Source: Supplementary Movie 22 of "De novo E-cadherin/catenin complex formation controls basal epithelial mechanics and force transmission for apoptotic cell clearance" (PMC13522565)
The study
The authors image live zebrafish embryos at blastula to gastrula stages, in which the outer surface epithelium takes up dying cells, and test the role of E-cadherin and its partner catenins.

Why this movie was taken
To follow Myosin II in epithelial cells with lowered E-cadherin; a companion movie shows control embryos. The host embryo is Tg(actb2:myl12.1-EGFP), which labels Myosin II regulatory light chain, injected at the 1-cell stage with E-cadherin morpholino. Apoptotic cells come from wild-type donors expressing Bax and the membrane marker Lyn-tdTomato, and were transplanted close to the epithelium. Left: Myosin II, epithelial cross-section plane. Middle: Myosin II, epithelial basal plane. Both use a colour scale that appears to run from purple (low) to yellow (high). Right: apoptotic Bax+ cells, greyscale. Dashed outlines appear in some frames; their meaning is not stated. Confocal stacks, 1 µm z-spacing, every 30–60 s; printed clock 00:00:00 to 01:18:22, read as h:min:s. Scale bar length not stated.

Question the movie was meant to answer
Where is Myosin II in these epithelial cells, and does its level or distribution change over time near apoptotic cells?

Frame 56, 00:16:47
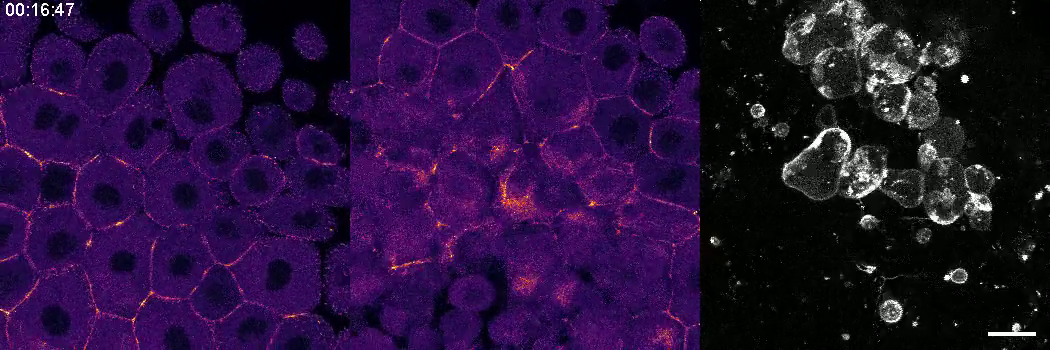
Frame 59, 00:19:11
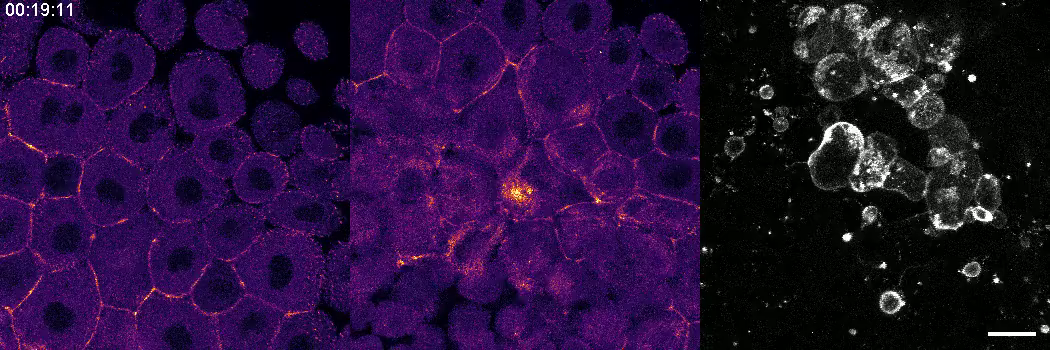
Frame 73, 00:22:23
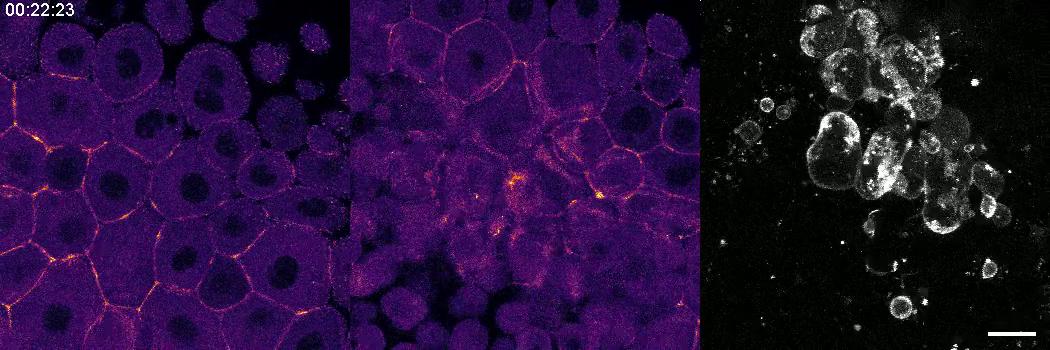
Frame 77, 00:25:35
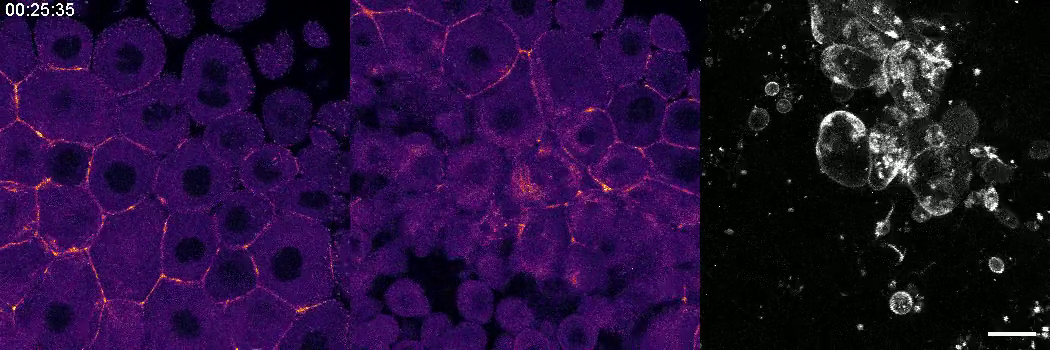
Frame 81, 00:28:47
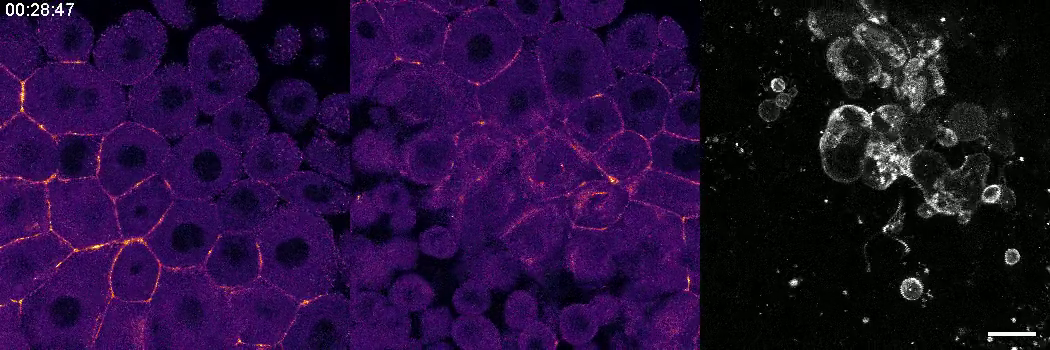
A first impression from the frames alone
Basal Myosin II foci flare repeatedly, perhaps with a rhythm of about six to seven minutes that moves between sites. Seen: dense basal foci peak near 00:19:11, 00:26:23, 00:32:47, 00:38:23, 00:45:34 and about 00:51:30, with dimmer or diffuse phases between several of them. By eye the spacing is about 5.5 to 7 minutes, but successive peaks are not all at the same place. Inference: an excitable, pulsatile actomyosin cortex that fires where a corpse indents it but never matures into a closing cup. Pulsatile Myosin is known in other epithelia, often with faster cycles. The peaks were picked by eye and refocusing contributes, so periodicity is only a hypothesis.

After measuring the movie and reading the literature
Myosin II flares near corpses, rhythm not shown
In one zebrafish embryo with low E-cadherin, bright patches of the motor protein Myosin II come and go on the underside of surface cells near dying cells, but the suggested six-to-seven-minute rhythm could not be told from chance, in the region as a whole or in either of two cell sites followed by hand.

Two deciding tests could not be run: the movie offers neither a projection over the basal micrometres nor a reference channel in the epithelium. Focus is therefore only partly controlled.

When surface cells of the early zebrafish embryo meet dying neighbours, Myosin II gathers briefly on their underside during engulfment. The first reader saw Myosin patches flare around corpses in an E-cadherin-depleted embryo and proposed a beat of six to seven minutes that moves between sites.

The flares are visible and measurable. With repeated frames removed and arrowheads masked, five of the six listed peaks are found, at 19.2, 26.4, 32.8, 38.4 and 52.0 minutes. The sixth is mostly another patch at the frame edge. Of 94 detected events, 69 lie within 10 pixels of corpse signal, against 44% of random points. Several bright patches persist and change shape over consecutive frames. Focus still contributes: frame-to-frame changes track dark area weakly, the median event lasts two frames, and one dip coincides with a whole-frame dimming.

The rhythm is not established. The best period is 6.7 minutes, but red noise does as well 29% of the time. None of 16 region and percentile variants is significant for any period; five of 16 reach p<0.05 in the band chosen from the same peaks. Six-peak chains as regular as the reader's can be picked from 42% of random series. Neither of two hand-tracked sites is periodic, nor are the control or p120-catenin morphant movies. The tests are weak: pulses of three noise SDs are found only about half the time, so a faint rhythm is not excluded. That the beat came from choosing the brightest site at each moment is an inference.

The paper already reports excess, prolonged Myosin at corpse contacts in these morphants and shows this embryo at two times. A word search found no mention of pulsing. I did not see the main Fig 6 image or the images of Supp Figs 8F and 9A. The nearest outside result is in fly follicle cells, where E-cadherin loss makes basal Myosin cycles stochastic; normal cycles there fit a model of about seven minutes. This is a parallel in another tissue, not an explanation.

The excitable-cortex reading is not supported as stated; no mechanism was tested. What remains, in one cell of one embryo, is the possibility that 'prolonged' Myosin near a stalled corpse consists of irregular flares.

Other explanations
1. Excitable oscillator of about 6.5 min (about 8%). For: regional spectral maximum near 6.2-7 min, four early peaks, 5 of 16 band-limited p<0.05; fly basal myosin model period about 7 min. Against: no any-period significance, 0 of 2 sites, 0 of 2 other movies. Low power keeps it alive.
2. Mainly focus or plane shifts (about 12% for the main peaks; likely for many one- or two-frame events). For: frame-to-frame change tracks dark area, median event two frames, local 30th percentile rises with the flare, frame 57 dip is frame-wide, single plane. Against: no consistent surround change; patches at frames 58-60 and 86-90 persist and change shape.
3. Irregular 2.4-7.2 min repeats on one cell: a version of the best explanation, not separate (see novel case). Amplitude only 1.5-1.8x, p=0.63-0.84, focus not excluded.
4. Display artefact: repeats and arrowheads exist, were removed or masked, and do not make the peaks.

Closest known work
PMC13522565 (opened; source): the same accumulation, called prolonged; no pulse timing found.
PMC5399299 (passages opened): nearest outside paper. Fly follicle basal myosin oscillates; E-cadherin RNAi lowers amplitude and makes cycle time 'very stochastic'. Same: basal surface, E-cadherin loss, irregular timing. Differs: no corpses, other tissue.
PMC5865161 (passages opened): ROCK/phosphatase oscillator, model period about 7 min. Differs: a real rhythm, other tissue.
PMC4759631 (passages opened): flw loss gives basal myosin fluctuations of highly variable period.
Abstract only, not opened: PMC7043108, PMC8585483, PMC5380344.
Left as new: at most, irregular repeated flares at stalled corpse contacts in one embryo, untested.

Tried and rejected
Regional spectrum against AR(1); 16 variants; top-six CV; chain null; Rayleigh; two hand-tracked sites; dark-area and surround checks; control and p120 MO movies. Fixed drift-corrected sites gave 49 same-site pairs 3-12 min apart, but without a null, and moving tissue mixes cells, so they were not counted as repeats (also). Mean regional intensity shows no 6-7 min signal (p=0.73 in the band). A check failed on array size and was redone as a check.

